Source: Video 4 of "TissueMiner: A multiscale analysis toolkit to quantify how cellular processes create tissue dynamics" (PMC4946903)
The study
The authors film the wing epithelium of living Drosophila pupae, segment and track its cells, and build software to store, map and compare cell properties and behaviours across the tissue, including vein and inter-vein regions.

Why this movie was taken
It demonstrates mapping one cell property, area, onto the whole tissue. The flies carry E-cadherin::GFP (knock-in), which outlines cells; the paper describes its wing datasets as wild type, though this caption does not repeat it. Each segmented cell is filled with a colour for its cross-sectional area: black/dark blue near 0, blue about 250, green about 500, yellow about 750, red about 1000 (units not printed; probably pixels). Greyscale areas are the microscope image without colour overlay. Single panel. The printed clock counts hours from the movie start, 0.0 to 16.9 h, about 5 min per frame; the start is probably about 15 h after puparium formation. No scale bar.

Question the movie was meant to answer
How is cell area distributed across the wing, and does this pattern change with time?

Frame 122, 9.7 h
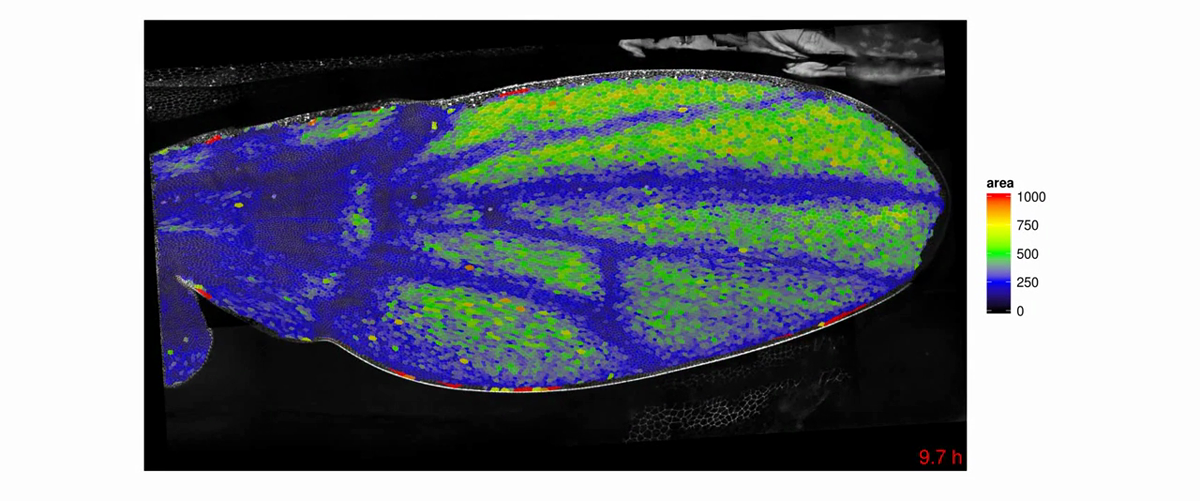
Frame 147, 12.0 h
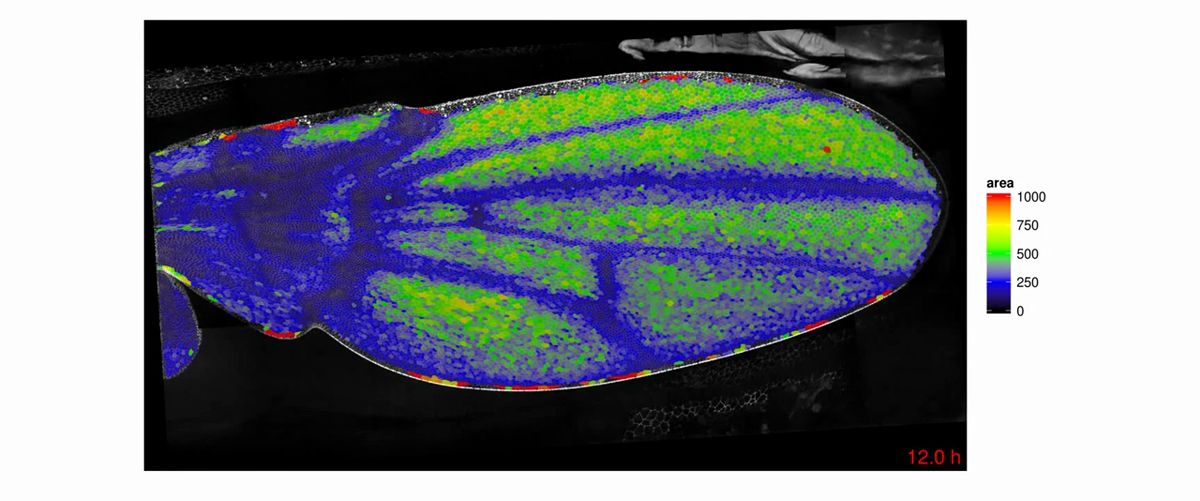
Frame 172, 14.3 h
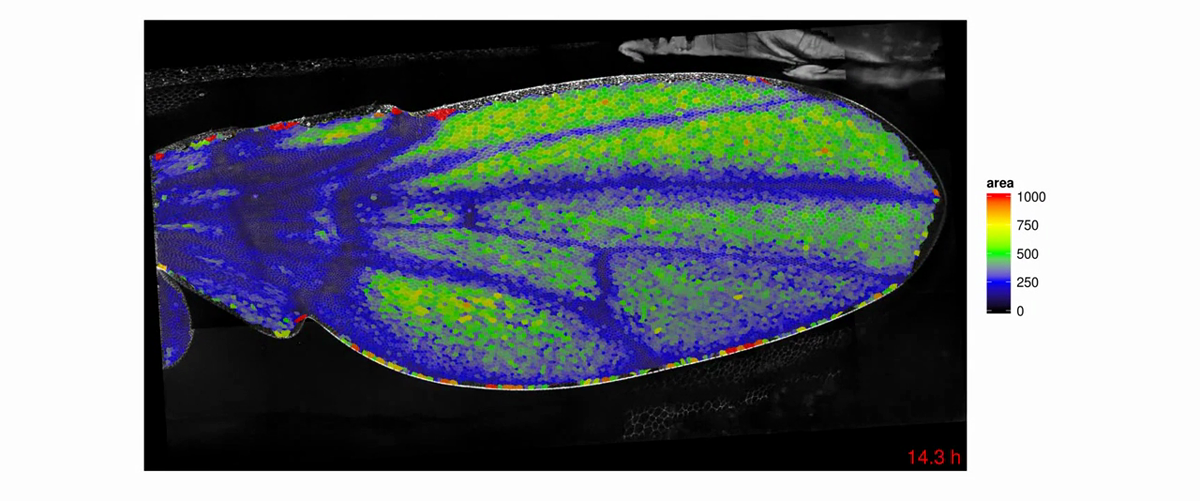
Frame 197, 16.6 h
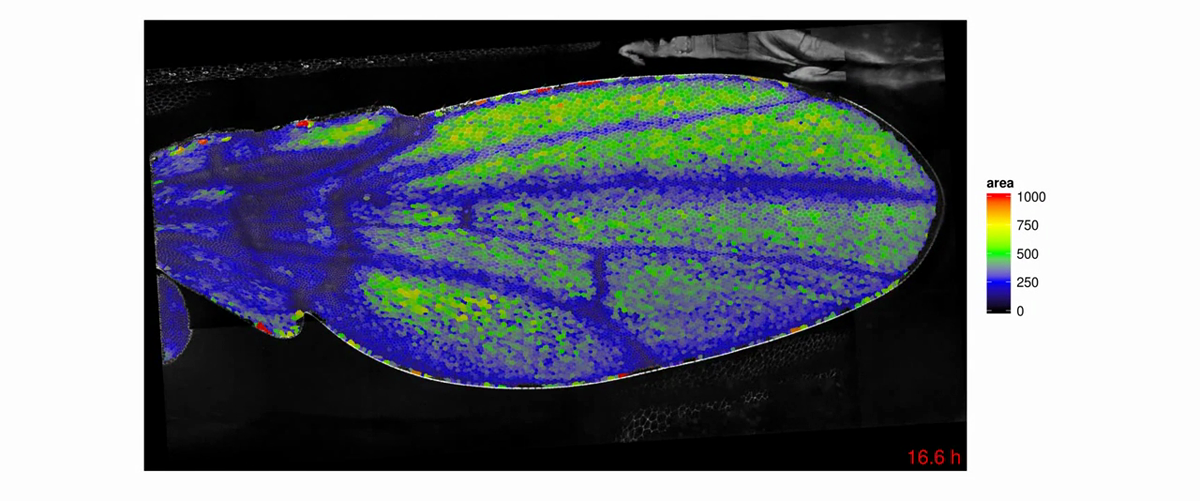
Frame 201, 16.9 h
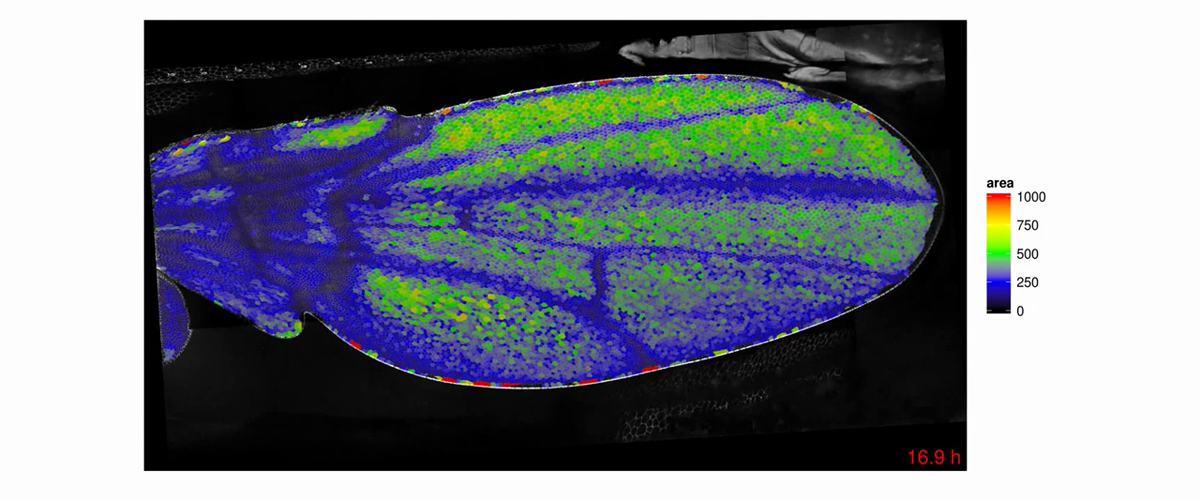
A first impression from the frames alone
A second, proximal curved line of extremely small cells sharpens inside the hinge. The close-ups show a dark curved band in the hinge core that becomes narrower and more distinct by about 11-16 h, in addition to the known belt at the hinge-blade border. The two bands bracket the remaining larger-cell stripe. The notes treat the core as uniformly small. Inference: the bands may be incipient folds or boundaries of future hinge plates, with local apical constriction; steep tissue would also look small in projection.

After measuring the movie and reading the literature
A second arc of tiny cells in the wing hinge
In one filmed fly pupal wing, a second short arc of very small cells deepens inside the hinge, next to but not exactly on top of a strip where cells become round and a dim line that could be a crease.

What would settle this finding cannot be tested here: there is one wing, no depth, no myosin and no cell height.

The pattern is real but differs from the description. Decoding the colour overlay, a low-area zone lies between higher flanks in 13 of 13 sampled frames and deepens from 78 to 37. At the last frame two minima bracket the larger-cell stripe. The zone begins before frame 126, narrows only about 20% from its widest, and is a short arc: present in 9 of 9 rows at y=185-249, absent in 4 of 4 at y=257-281.

Three features sit side by side. The thin dark curve is partly a dim line in the near-raw E-cadherin image. It lies proximal to the smallest cells in 17 of 18 row measurements, runs further posteriorly, and was there before the small-cell zone arrived. Video 5 shows a strip where cells become round, the low-elongation fraction rising from 0 at frame 97 to 0.92 at frame 190. The area minimum is distal to the roundest cells in 18 of 18 rows, by 6-14 pixels at the end. My first version called them one band of small, round cells; that was too strong.

Tissue converges here in projection. Length along the wing fell to 0.62 or less in 28 of 36 intervals in the zone against 5 of 63 beside it; in Video 8 alone, 9 of 12 against 0 of 21. Static, forward-backward and synthetic-compression controls worked, but blurred the ratios. All overlays show the same wing.

I favour convergence during hinge contraction beside an incipient crease, at about 50%. Foreshortening on a slope, at about 30%, would shrink, round and shorten PD-elongated cells in the same way. The dim line's early presence, and its failure to deepen clearly, speak against a simple forming fold. Active constriction has no positive evidence.

The paper displays the end state: small hinge cells in Fig 2A', a second low-elongation arc in Fig 2B', the dim line in Fig 2C'. The text says only that proximal hinge cells are small. Fig 1E traces the hinge-blade belt but not this arc; Figs 3-5 and the two Fig 5 supplements opened do not show it late. The nearest opened paper, PMC4574473, treats hinge contraction and warns that much of the hinge was hard to track, a caution here too. I found no description of the arc in the passages read or in searches, which cannot exclude older anatomy. What remains is a modest, single-wing detail of a known process.

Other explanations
(1) Foreshortening on a sloping surface as the main cause (about 30%). For: PD-selective shortening, PD-elongated cells becoming rounder and smaller, dim line alongside. Against: much of the small-cell zone is bright and looks in focus, the zone is about 40 px wide, and the area minimum is offset from the dim line. Cannot be excluded without depth.
(2) Active apical constriction of a specified strip (about 10%). For: small apices. Against: nothing positive; no myosin or height data; untested.
(3) Brightness, overlay, segmentation or tiling artefact as the whole cause (about 5%). For: negative B-R/raw correlation; small hinge cells are hard to segment. Against: equal-brightness comparison and the separate elongation map, though both use the same segmentation. No clear straight tile edge at the band in a time mean that retains red-bar residue.
(4) Something else, e.g. pre-existing small-cell fate carried with flow (about 5%).

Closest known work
Nearest opened: PMC4574473 (passages). Same: pupal-wing films, hinge contraction pulls the blade, Dumpy anchors part of the hinge. It says outside a triangular hinge region cells were 'too small and elongated to be consistently tracked'. Different: passages read describe no second arc. Left as possibly new: the time course and position of the proximal arc, its offset from the round-cell strip and dim line, and concentrated convergence there, in one wing.
PMC10843330 (passages): hinge as one region with PD shear; no arc seen in passages. PMC7617321 (passages) and PMC11806038 (passages): hinge contraction as source of blade tension; no arc seen in passages.
Not opened (titles/abstract openings only): PMC3669132, larval hinge folds and JAK/STAT in wing-hinge development; PMC6218478, wing-disc folds without apical constriction.

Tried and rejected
Cell counting by intensity minima failed and is not used. Video 7 neighbour colours showed no visible band. Identity of the dark line and the area minimum rejected: offset in 17 of 18 rows. Identity of the small-cell and round-cell arcs also rejected: area minimum distal in 18 of 18 rows. Passive carriage of a fixed cell set is doubtful, not excluded: material at the low-area edge at frame 97 (x about 292) is carried to about 247-257, but the half-depth edge at frame 200 is x=230; that edge also shifts as the minimum deepens. Tile shading: no clear edge, test weak.

